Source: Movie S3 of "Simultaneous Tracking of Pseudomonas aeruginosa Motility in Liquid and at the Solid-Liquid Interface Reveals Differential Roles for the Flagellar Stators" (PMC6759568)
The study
The authors build a label-free microscope that combines several imaging modes to follow single cells of P. aeruginosa, a rod-shaped bacterium with a single polar flagellum, both in bulk liquid and at a glass surface. They use it to compare the wild type with mutants lacking flagellar stators, the static motor parts that generate torque.

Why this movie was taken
Most of their imaging ran at about 42 frames per second. Here only a third of the camera chip was used, to reach 333 Hz (about 3 ms per frame), and follow a cell swimming at the glass surface more closely. The caption does not state the strain genotype; it is probably the wild type, PAO1. Imaging is differential interference contrast (DIC) with no stain, in LB medium at 37°C. Each frame is binarized (threshold 2× the standard deviation of background intensity), so pixels are white or black; scattered single white pixels are noise from the short exposure. Single panel; clock in ms, 0 to 1485 ms; scale bar 5 µm.

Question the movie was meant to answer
How do the position, speed and orientation of the cell body change along its path when sampled at very short intervals?

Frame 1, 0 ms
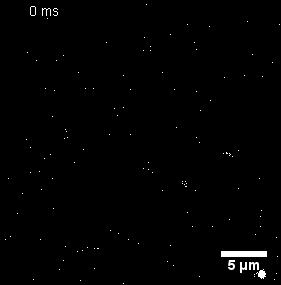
*Pseudomonas aeruginosa* swims by turning one helical flagellum at a cell pole. Stators anchored in the cell wall pass ions down their gradient and use that energy to turn the rotor. From other work, this species carries two stator sets, MotAB and MotCD, and reversing the motor switches the flagellum between pushing and pulling the body. The body counter-rotates to balance the flagellar torque, so an off-axis flagellum should make it wobble. Near glass, drag on the rolling body and turning flagellum tends to bend the path into circles, and a pole can also catch on the surface. At about 3 ms per frame, speed changes, wobble and reorientations that blur together at 42 Hz may become separable.

At the start, no rod-shaped cell lies clearly in the open field. The one strong object is a compact, nearly round body about 0.9 µm across near the field's edge, below the scale bar. That is about one cell width, so it may be a bacterium seen nearly end-on, tilted up from the glass, though thresholded DIC keeps only the strongest-contrast part of a cell and could shorten a lying rod. Two loose pixel clusters elsewhere are too sparse to call cells. One frame cannot show whether the body is swimming or attached.

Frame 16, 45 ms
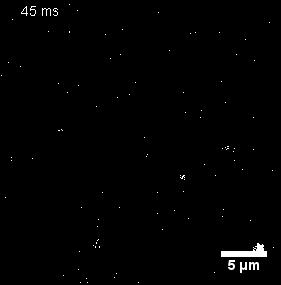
The compact body is swimming, so it is a motile cell and not one attached to the glass. It covered roughly 2.8 µm in 45 ms, about 60 µm/s, on a nearly straight path into the field. Its progress was the same way throughout, with no visible stop or reversal, so the motor probably kept turning in one sense. Brownian motion would move a micrometre-sized body only about 0.2 µm in this time, and faint clusters elsewhere flicker near their old places instead of streaming with it, which argues against bulk flow. Those clusters recur, so they may be weak-contrast fixed objects.

This weakens the earlier end-on reading: a rod tilted steeply up from the glass would not be expected to travel sideways so fast. Thresholded DIC is probably catching only part of a cell lying closer to its path. The overlaid scale bar now hides part of the body, so its ragged outline cannot show wobble, and any slowing is uncertain.

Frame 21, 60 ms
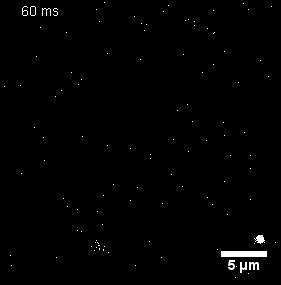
The cell keeps swimming at about the same pace: it advanced roughly 0.9 µm in 15 ms, about 60 µm/s, with almost no sideways drift. The slowing left open earlier is therefore not supported. Steps between neighbouring frames vary by about as much as the thresholded outline flickers, so no pause or burst can be claimed. A steady heading fits a motor still turning in one sense, and nothing suggests a pole has caught on the glass. The weak clusters reappear near their old places as the cell moves on, further evidence against bulk flow.

Now clear of the scale bar, the detected body is again nearly round, about 0.9 to 1 µm across, so its long axis cannot be read and a tilted cell remains possible. DIC thresholding may equally be keeping only one end of a flat-lying rod. Loose pixels along one flank come and go within a few milliseconds; rolling or wobble could do this, but so could contrast hovering at threshold.

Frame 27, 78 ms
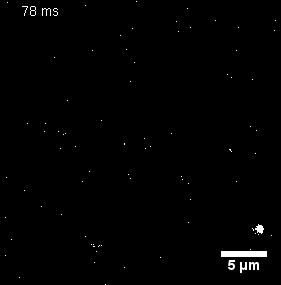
The cell holds its run, swimming about 1.1 µm in 18 ms (roughly 60 µm/s) along almost the same line, with less than 0.1 µm of sideways drift. Flagellar thrust and drag therefore remain in balance, and the motor has probably not changed its sense of rotation. No bend toward a circular path shows yet, but a gentle surface-induced curve could be undetectable over about 5 µm of total travel.

The loose pixels beside the body now look less like wobble. They spread widest at 63 to 66 ms and vanish at 75 ms, yet whenever they return they lie on the same flank, across the direction of travel. A feature carried around by a rolling body would be expected to change sides, so a weak DIC edge set by the optics' fixed shear direction is more likely. Sampling is too sparse to exclude a roll-linked flicker, and the rod's long axis remains unresolved.

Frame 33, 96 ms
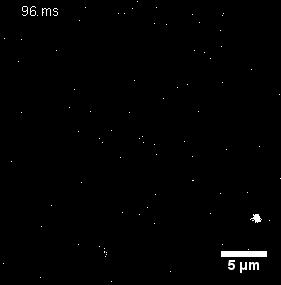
The cell keeps swimming, and its path has begun to lean sideways. It covered about 1.2 µm in 18 ms (roughly 65 µm/s), within error of its earlier pace, so thrust is sustained and the motor has probably not reversed. It also shifted about 0.25 to 0.3 µm sideways, whereas it drifted less than 0.1 µm over the previous 18 ms. The body's opposite edge moved too, so the shift is not just added flank pixels.

Most of this shift came before about 87 ms and then levelled off. A steady surface-induced curve would keep building, so a small nudge from rotational or translational Brownian motion, or part of a helical wobble, fits at least as well. The loose pixels still return on the same flank, keeping the optical-edge reading ahead of body rolling. The outline looks slanted around 93 ms but is compact again by 96 ms, too brief to count as reorientation.

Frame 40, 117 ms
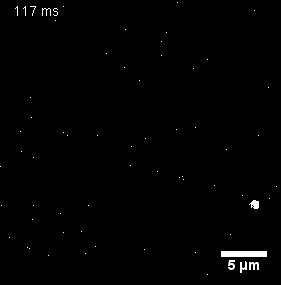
The cell keeps swimming forward, covering about 1.5 µm in 21 ms, or roughly 70 µm/s. That is slightly above its earlier pace but within the scatter from its ragged outline. It barely advances between 108 and 111 ms, then makes two larger steps. These changes match the outline flicker, so they do not show a motor pause or burst. Continued progress argues against a reversal or a pole catching on the glass.

The body also drifts roughly 0.2 µm further toward the flank with the loose pixels. The lean therefore persists without clearly growing, at about 10° since 78 ms. Brownian rotation measured for this species in bulk liquid (PMC4817248) would typically turn a cell only about 3° in this time, so it may contribute but probably does not explain all of the lean. A gentle surface-induced arc or a slow helical wobble remains possible.

The flank pixels stay on one side, giving no sign of rolling. A few pixels intermittently travel with the cell about 1.4 µm beyond its opposite flank, possibly a weak diffraction fringe from a body slightly out of focus. Its long axis remains unresolved.

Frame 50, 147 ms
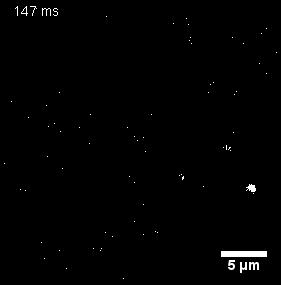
The cell keeps swimming at an essentially unchanged pace, covering about 1.8 µm in 30 ms (roughly 60 µm/s), so flagellar thrust still balances drag and the motor has probably not reversed. Larger and smaller steps alternate, but they match the outline's flicker and show no motor burst or pause.

The cell also moves another 0.35 to 0.4 µm toward the same flank, gradually rather than in one jump. Since 78 ms its path has leaned about 10° from the initial line. Brownian rotation would typically give only 3 to 4° over this time, using the value measured for this species in bulk liquid (PMC4817248), so it is a weak explanation by itself. A gentle surface-induced arc remains possible, though the lean is not clearly growing. A wobbling cell should swing back toward its mean course, which has not been seen, but wobble about an already tilted heading is not excluded.

The outline slants briefly near 138 ms, too transient to reveal the long axis. Both faint clusters only jitter near their old places, so bulk flow is still not carrying the cell.

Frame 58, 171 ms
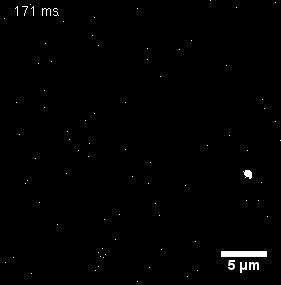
The cell keeps swimming at the same pace, covering about 1.6 µm in 24 ms (roughly 65 µm/s), so flagellar thrust is sustained and the motor has probably not reversed. The two halves of the interval give similar forward progress, with no stall or sign of a pole catching on the glass.

Sideways movement is less even. The cell holds nearly straight until about 159 ms, then shifts roughly 0.3 µm toward the same flank by 168 ms and stays there once the flank pixels vanish. Averaged over the interval, the lean is about 12°, close to the previous value, so a tightening surface-induced arc is still not shown.

A cell wobbling about an already tilted heading could advance sideways in such uneven steps. Slanted outlines at 150 and 162 ms would fit this, but threshold flicker explains them equally well, and no regular period is established.

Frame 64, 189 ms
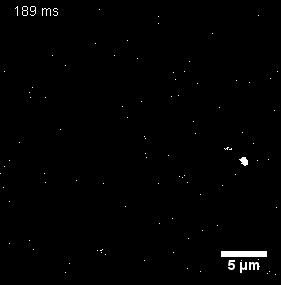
The cell keeps swimming and may be speeding up slightly: it covers about 1.5 µm in 18 ms, or roughly 80 µm/s against 60 to 70 before. It advances in every frame, so the motor has probably not reversed. One short interval with a ragged outline cannot establish a rise in thrust or a drop in drag near the glass.

The cell also drifts about 0.4 µm toward the same side. Its lean has read 10°, 12° and now about 16°, which modestly favours a gentle surface-induced arc, although the error is several degrees and a one-off change of heading still fits.

The outline slants at 174 and 177 ms, as it did at 138, 150 and 162 ms, but since 60 ms its tilt shows no 12 ms repeat of the kind a rolling body might give. On average it leans the same way, some 35 to 50° off the path, which fits a fixed DIC edge better than body rolling.

A faint cluster ahead of the cell recurs without travelling with it, so it is probably a separate weak-contrast object.

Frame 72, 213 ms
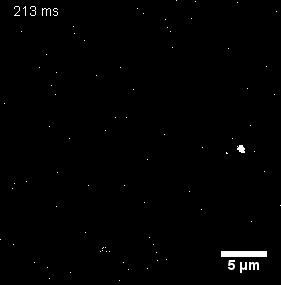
The cell keeps swimming, but the possible speed-up is not borne out: it covers about 1.4 µm in 24 ms, or roughly 60 µm/s, back within its earlier range. Thrust was therefore probably not raised. The cell barely advances around 189 to 192, 201 to 204 and 210 to 213 ms, with longer steps between. These hesitations recur about every 10 ms, and the faint clusters that stay in place jitter at the same rate, so they are probably image jitter and not motor pauses. Continued progress also argues against a reversal or a caught pole.

The sideways drift is about 0.3 µm, a lean of 12 to 14°. The rise to 16° did not continue, so the tightening-arc reading loses support; a modest, lasting heading change fits better, though its cause is unknown.

The slant returns at 198 and 201 ms, but its irregular recurrence still cannot separate body rolling from threshold flicker.

The cell draws level with the faint cluster and passes about 1.6 µm to its side without stopping. The cluster stays near its old place, strengthening the separate-object reading; a brief pixel strand between them at 204 ms does not show contact.

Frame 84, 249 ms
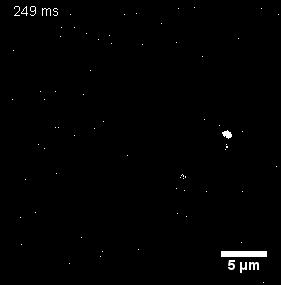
The cell has turned. Its run bends toward the faint cluster's side, with about 1.5 µm of sideways movement in 36 ms against about 0.3 µm in the previous 24 ms. Sideways and forward progress are now similar, so its heading has swung by roughly 30° or more. Most of the turn came early, by about 225 ms, and the new course then roughly holds.

The cell keeps its pace, about 2.1 µm or 60 µm/s. It may slow to near 50 µm/s between 219 and 237 ms, but that is within outline error. No stop or backtracking suggests a motor reversal. Brownian rotation would typically turn this species only 2 to 3° in this time (from the bulk value in PMC4817248), so drag or brief contact at the glass, or a shift in the flagellum's angle, is more likely. From other work, this species can also wrap its flagellum around the body and turn widely, but it swims much more slowly then (PMC13584743), which the kept pace does not match.

The outline lengthens along the new course at 243 ms, as a realigning rod might, but averaged over the turn its long axis has shifted by less than 10°, and similar slants came earlier. The faint pixels stay within a few tenths of a micrometre of their old place as the cell turns, so they are still best read as a separate object.

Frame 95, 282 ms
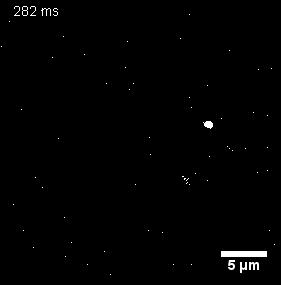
The cell has left its bend and is swimming on a new, nearly straight course, covering about 2.3 µm in 33 ms, or roughly 70 µm/s. Both halves of the interval head about 60° from the initial line, against 12° before the turn, so the total swing is nearer 50° than the 30° minimum given earlier. It kept its pace without backtracking, so the motor probably did not reverse. A steady surface-induced circle should have kept bending the path, so a short-lived disturbance, such as brief contact with the glass or a shift in the flagellum's angle, fits better.

The outline lengthens roughly along this course at 261 and 264 ms, as a realigned rod might, and averaged over the interval its long axis lies close to the path, although it looks compact again at 270 and 282 ms.

The faint pixels recur in their old place while the cell pulls more than 3 µm away. They mark a fixed weak-contrast object that the passing cell neither caught nor dragged along.

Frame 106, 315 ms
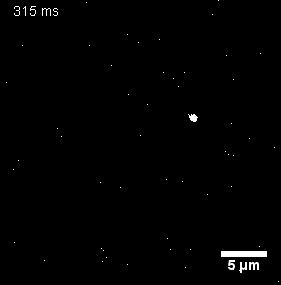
The cell keeps swimming on its post-turn course, though perhaps a little more slowly: it covers about 1.8 µm in 33 ms, roughly 55 µm/s against 70 in the previous interval. Progress falls from about 60 µm/s up to 300 ms to nearer 50 µm/s after. With steps this short and an outline this ragged, that hints at a dip in thrust or extra drag near the glass but cannot establish either. Continued movement argues against a motor reversal or a pole held on the surface.

Its heading is now about 65° from the initial line, with any further bending within error of the previous 60°. A lasting straight course supports a brief disturbance at the turn over a continuous surface-induced circle.

The outline lengthens roughly along the path at 288 and 303 ms but slants differently by 315 ms, so body orientation remains unresolved. The faint clusters still flicker in place while the cell moves away, which continues to argue against bulk flow.

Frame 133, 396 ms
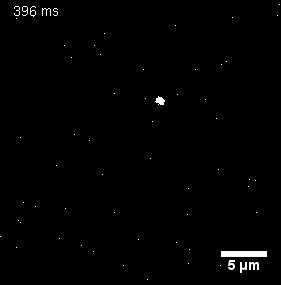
The cell keeps swimming, and the slower pace hinted at earlier now looks real. It covers about 4.0 µm in 81 ms, or 50 µm/s, where most earlier intervals gave 55 to 70. The stretch around 354 to 369 ms reads nearer 40 µm/s, but ragged outline could account for that dip. Progress never stops or backtracks, so a motor reversal or a caught pole remains unlikely. Extra drag close to the glass or slightly lower motor torque could produce the slowdown. Swimming out of the focal plane would also shorten the apparent path, though the detected body keeps much the same size.

Its average heading, about 63° from the initial line, matches the earlier 60 to 65°. The path bows sideways by only about 0.2 µm, with a slightly more sideways course after 369 ms, too little to establish a second turn or wobble.

The outline lengthens roughly along the path at 330, 369 and 384 ms, which favours a rod aligned with its motion. It is compact at 354 ms, however, and similar slants preceded the turn.

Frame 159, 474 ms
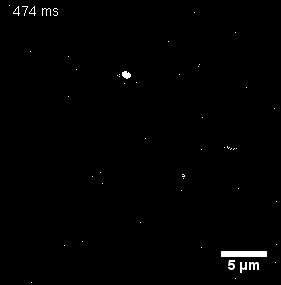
The cell swims on and regains its earlier pace, covering about 4.6 µm in 78 ms, nearly 60 µm/s against 50 before. The slowdown was therefore temporary. This fits a passing rise in drag near the glass, a dip in torque or a path briefly out of plane better than a lasting loss of motor power. No stop or backtracking suggests a reversal or caught pole.

Its average heading is now about 52° from the initial line, some 10° back from 63° and opposite in sense to the big turn. A surface-induced circle should keep bending one way, so this weakens that reading. Brownian rotation, which would typically give about 4° in this time (from the bulk value in PMC4817248), could contribute but would have to be unusually large to do it alone.

The outline lies roughly along the path at 435, 447 and 462 ms, favouring an aligned rod. The loose pixels at 408, 423 and 474 ms remain on the same optical side although the cell has turned, supporting a DIC edge over rolling. A thin pixel strand and small cluster at 474 ms sit where the fixed faint clusters recur, so they are probably those same objects.

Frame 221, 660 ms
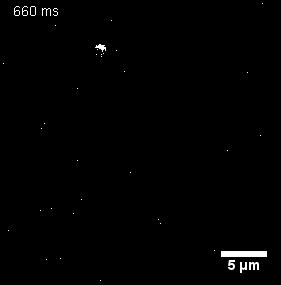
The cell reverses its swimming direction, the first clear reversal in this movie and most likely a switch in the sense of motor rotation. Until about 567 ms it keeps its old heading at 60 to 70 µm/s. It then gains only about 1 µm by 597 ms, and by 630 ms it is heading back at about 50 to 55 µm/s. If it slowed only for the switch, it turned near 590 ms, and any pause lasted no more than about 15 ms.

The return course differs by about 165 to 170° from the outward one and runs within a micrometre of it. A body swinging round through so large an angle should have traced a wider arc, so the flagellum probably changed between pushing and pulling, letting the other pole lead. Outlines at 537 and 567 ms fit a rod aligned with its path, but do not show which pole carries the flagellum. The slightly slower return could reflect the new swimming mode or drag near the glass. Loose pixels stay on much the same side despite the reversal, again favouring a DIC edge.

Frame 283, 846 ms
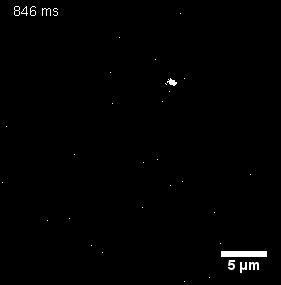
The cell continues its return run without switching again, so its motor has probably kept one sense of rotation since the reversal, for about a quarter of a second. It covers about 8.5 µm in 186 ms, averaging 46 µm/s, but its pace is uneven: near 50 µm/s at first, down to about 30 around 800 to 820 ms, and back near 50 by 840 ms. No comparably deep slowing appeared on the outward run away from the reversal, so this is probably a real, passing fall in torque or rise in drag.

The whole return is slower than the 60 to 70 µm/s before the reversal. The new swimming mode may deliver less net thrust, but in bulk liquid this species swims equally fast forward and backward (PMC4817248), so a difference would probably need the glass. In *P. putida* the slow mode is a flagellar bundle wrapped around the body (PMC5711944); nothing here shows the flagellum.

Its course departs from a straight line by only about 0.1 µm, so any surface-induced arc has a radius of tens of micrometres. Closeness to glass should lower speed and raise curvature together (PMC5155295), so a slow but straight run does not clearly fit a cell nearer the surface. The outline lengthens roughly along the path at 690 and 816 ms, favouring an aligned rod, though the leading pole still cannot be identified.

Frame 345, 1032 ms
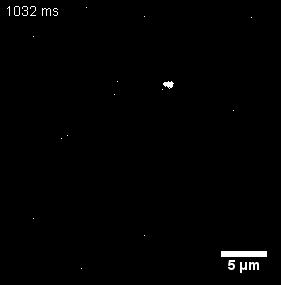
The cell reverses a second time, most likely because its motor switched rotation sense again about a third of a second after the first reversal. It does not brake smoothly. It swims near 47 µm/s until about 885 ms, nearly stops for about 20 ms around 910 ms, then moves about 0.7 µm further the same way by 939 ms. Between 939 and 969 ms it stays within about 0.2 µm, a second stop of some 30 ms, then heads back at roughly 25 and by 1010 ms nearly 70 µm/s.

The first stop looks like a pause, because direction is unchanged afterwards. Such pauses have been described in freely swimming *P. aeruginosa* (PMC4817248), though later work suggests that they come from the cell touching a surface (PMC13584743), which is plausible at this glass. A falling torque or a momentary motor stop would look the same.

The new course differs by about 170° from the old and at first stays within about 0.5 µm of it, again suggesting a swap between pushing and pulling. The recovery to 60 to 70 µm/s, the pace before the first reversal, argues against lasting power loss and fits either a slower intervening mode or release from added drag. The body looks compact around the turn and lengthens roughly along the path by 1032 ms, but threshold flicker could do this.

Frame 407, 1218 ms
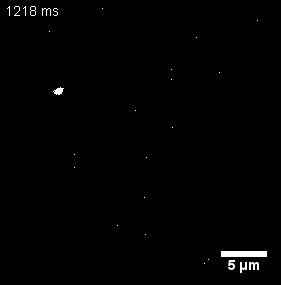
The cell holds its fast mode after the second reversal, covering about 12 µm in 186 ms (roughly 65 µm/s) with no stop or backtracking. Its motor has therefore probably kept one sense of rotation. The slower, halting return leg lies between two fast ones, so pushing and pulling may differ in speed here. Equal speeds are known for this species in bulk liquid (PMC4817248), while forward and backward swimming differ near surfaces in several single-flagellum bacteria (PMC5155295). One reversal pair is thin evidence, and contact with the glass on the return could explain it equally well.

The path now curves. Its heading swings 40 to 45°, all one way, with roughly half of the swing near 1095 ms, a nearly straight stretch, then the rest after 1155 ms. A surface-induced arc about 12 to 16 µm in radius would fit, close to the 14.6 µm mean reported for this species near glass (PMC5155295). Brownian rotation, which would typically give about 6° in this time, cannot readily account for it.

Averaged over tens of milliseconds, the outline's long axis rotates about 25° the same way, staying within about 10° of the path. This is the best sign yet that the rod turns with its course.

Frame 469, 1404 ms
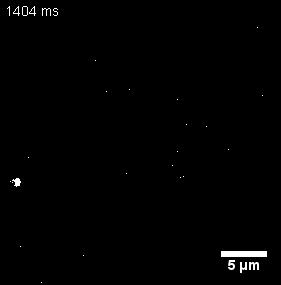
The cell keeps running in its fast mode, covering about 11.5 µm of path in 186 ms (roughly 60 µm/s) without stopping or backtracking, so its motor has probably kept one sense of rotation since the second reversal. A dip near 50 µm/s around 1311 to 1341 ms recovers at once and is within outline error.

The path bends a further 50 to 60° in the same sense, mostly before about 1330 ms, then runs nearly straight. Since 1032 ms the heading has swung roughly 100° one way, far more than Brownian rotation should give. This strengthens the surface-induced arc, with an overall radius near 12 µm that tightens to about 8 µm between 1218 and 1330 ms. The bend has the same sense as the turn near 225 ms. Pushing and pulling are expected to curve opposite ways near glass, as seen in *P. putida* (PMC5711944), so a shared sense fits the first and third runs using the same mode. The earlier fast run was much straighter, so swimming mode alone does not explain the bend; the cell may now be closer to the glass, though its speed shows no lasting fall.

The rod lies along its path at 1248 ms, but from 1281 ms its outline is compact and ragged. Changing alignment with the DIC shear, or slight tilt, could hide its long axis.

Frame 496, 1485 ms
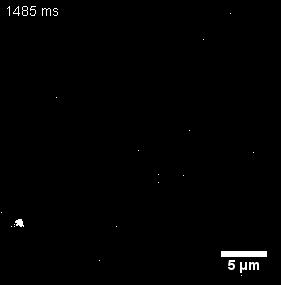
The cell keeps running to the end of the movie, covering about 4.4 µm in 81 ms (55 µm/s) without backtracking. Its motor has therefore probably kept one sense of rotation for about half a second since the second reversal. Swimming eases from near 60 to nearer 50 µm/s after 1446 ms, a small drop close to outline error that could reflect added drag or slight tilt.

The bend does not continue. An 8 to 12 µm arc should have turned the cell another 20 to 30°, but its path stays within about 0.2 µm of straight and bows, if anything, the other way. That weakens the case for a steady surface-induced circle. The cell's distance from the glass may vary; Brownian rotation alone should be too weak to cancel such a curve.

The body stays compact and ragged, with loose pixels still on the same optical side. Its position jitters by about 0.05 µm some 98 times a second, which could pass for body rolling. The jitter kept the same rate through both stops and all three runs, however, and the fixed clusters share it, so it belongs to the imaging. Fast sampling thus resolves position, speed and both reversals well, but gives no evidence of wobble.

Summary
*Pseudomonas aeruginosa* swims when stators use ion flow to turn a single polar flagellum, whose thrust is matched by drag on the body. From other work, reversing the motor swaps pushing for pulling. Here one cell swam at 60 to 70 µm/s from 0 ms, leaned slightly after 78 ms, then turned about 50° between 213 and 249 ms without stopping. It slowed briefly near 350 ms and recovered. Near 590 ms it reversed almost straight back along its path, probably by switching motor rotation, and returned more slowly and unevenly at about 46 µm/s, dipping to about 30 near 810 ms. It nearly stopped around 910 ms, moved on in the same direction, stopped again from 939 to 969 ms, then reversed and regained 60 to 70 µm/s. From 1032 to about 1330 ms its path bent roughly 100° one way, probably through hydrodynamic coupling to the glass, then ran nearly straight to 1485 ms at 50 to 60 µm/s. It was never seen to stay attached. Flagellum, motor and height above the glass were not visible.

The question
The movie answers this mostly for position and speed, and partly for orientation. Position is clear throughout: the body can be followed from 0 to 1485 ms, apart from overlap with the scale bar near 33 to 45 ms. Speed is clear over windows of about 20 ms or more: fast at 0 to 117 ms, slow at 660 to 939 ms, fast again from about 1010 ms. At 60 µm/s the cell moves only about 0.2 µm per 3 ms frame, close to the outline's flicker, so single-frame changes in speed are unreliable. Direction of travel is clear, including the turn by 249 ms and both reversals. Body orientation cannot be read frame by frame. Averaged over tens of milliseconds, the long axis stays within about 15° of the path from 249 to 1215 ms and turns with the bend after 1032 ms, but it is misleading before 213 ms and after 1300 ms, probably because DIC shear selects one edge. The only regular wobble, about 98 per second, is shared by the fixed clusters and so is not the cell's.

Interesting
1. The cell swam slower between its two reversals than before or after. Pushing and pulling may give different net speeds near glass, but in bulk liquid this species swims equally fast both ways (PMC4817248), so drag at the surface or a wrapped flagellum could explain it instead. Confidence is low, with one reversal pair and unknown height. Fluorescently labelled flagella, with height tracking over many reversals, would test it.

2. The cell turned about 50° near 225 ms without visibly reversing. Brownian rotation is far too weak; brief contact with the glass or a shift in flagellar angle could cause this. I am confident of the turn but not its cause. Imaging the flagellum at high speed, near glass and in bulk liquid, would separate these causes.

3. The cell halted twice before its second reversal, near 910 ms and from 939 to 969 ms, whereas the first reversal took no more than about 15 ms. The body may have touched the glass, or torque may have dropped before the motor switched. I am confident of the halts but not their cause. Comparing many reversals near glass and in bulk liquid, in wild type, Δ*motAB* and Δ*motCD* cells, would separate contact from torque.

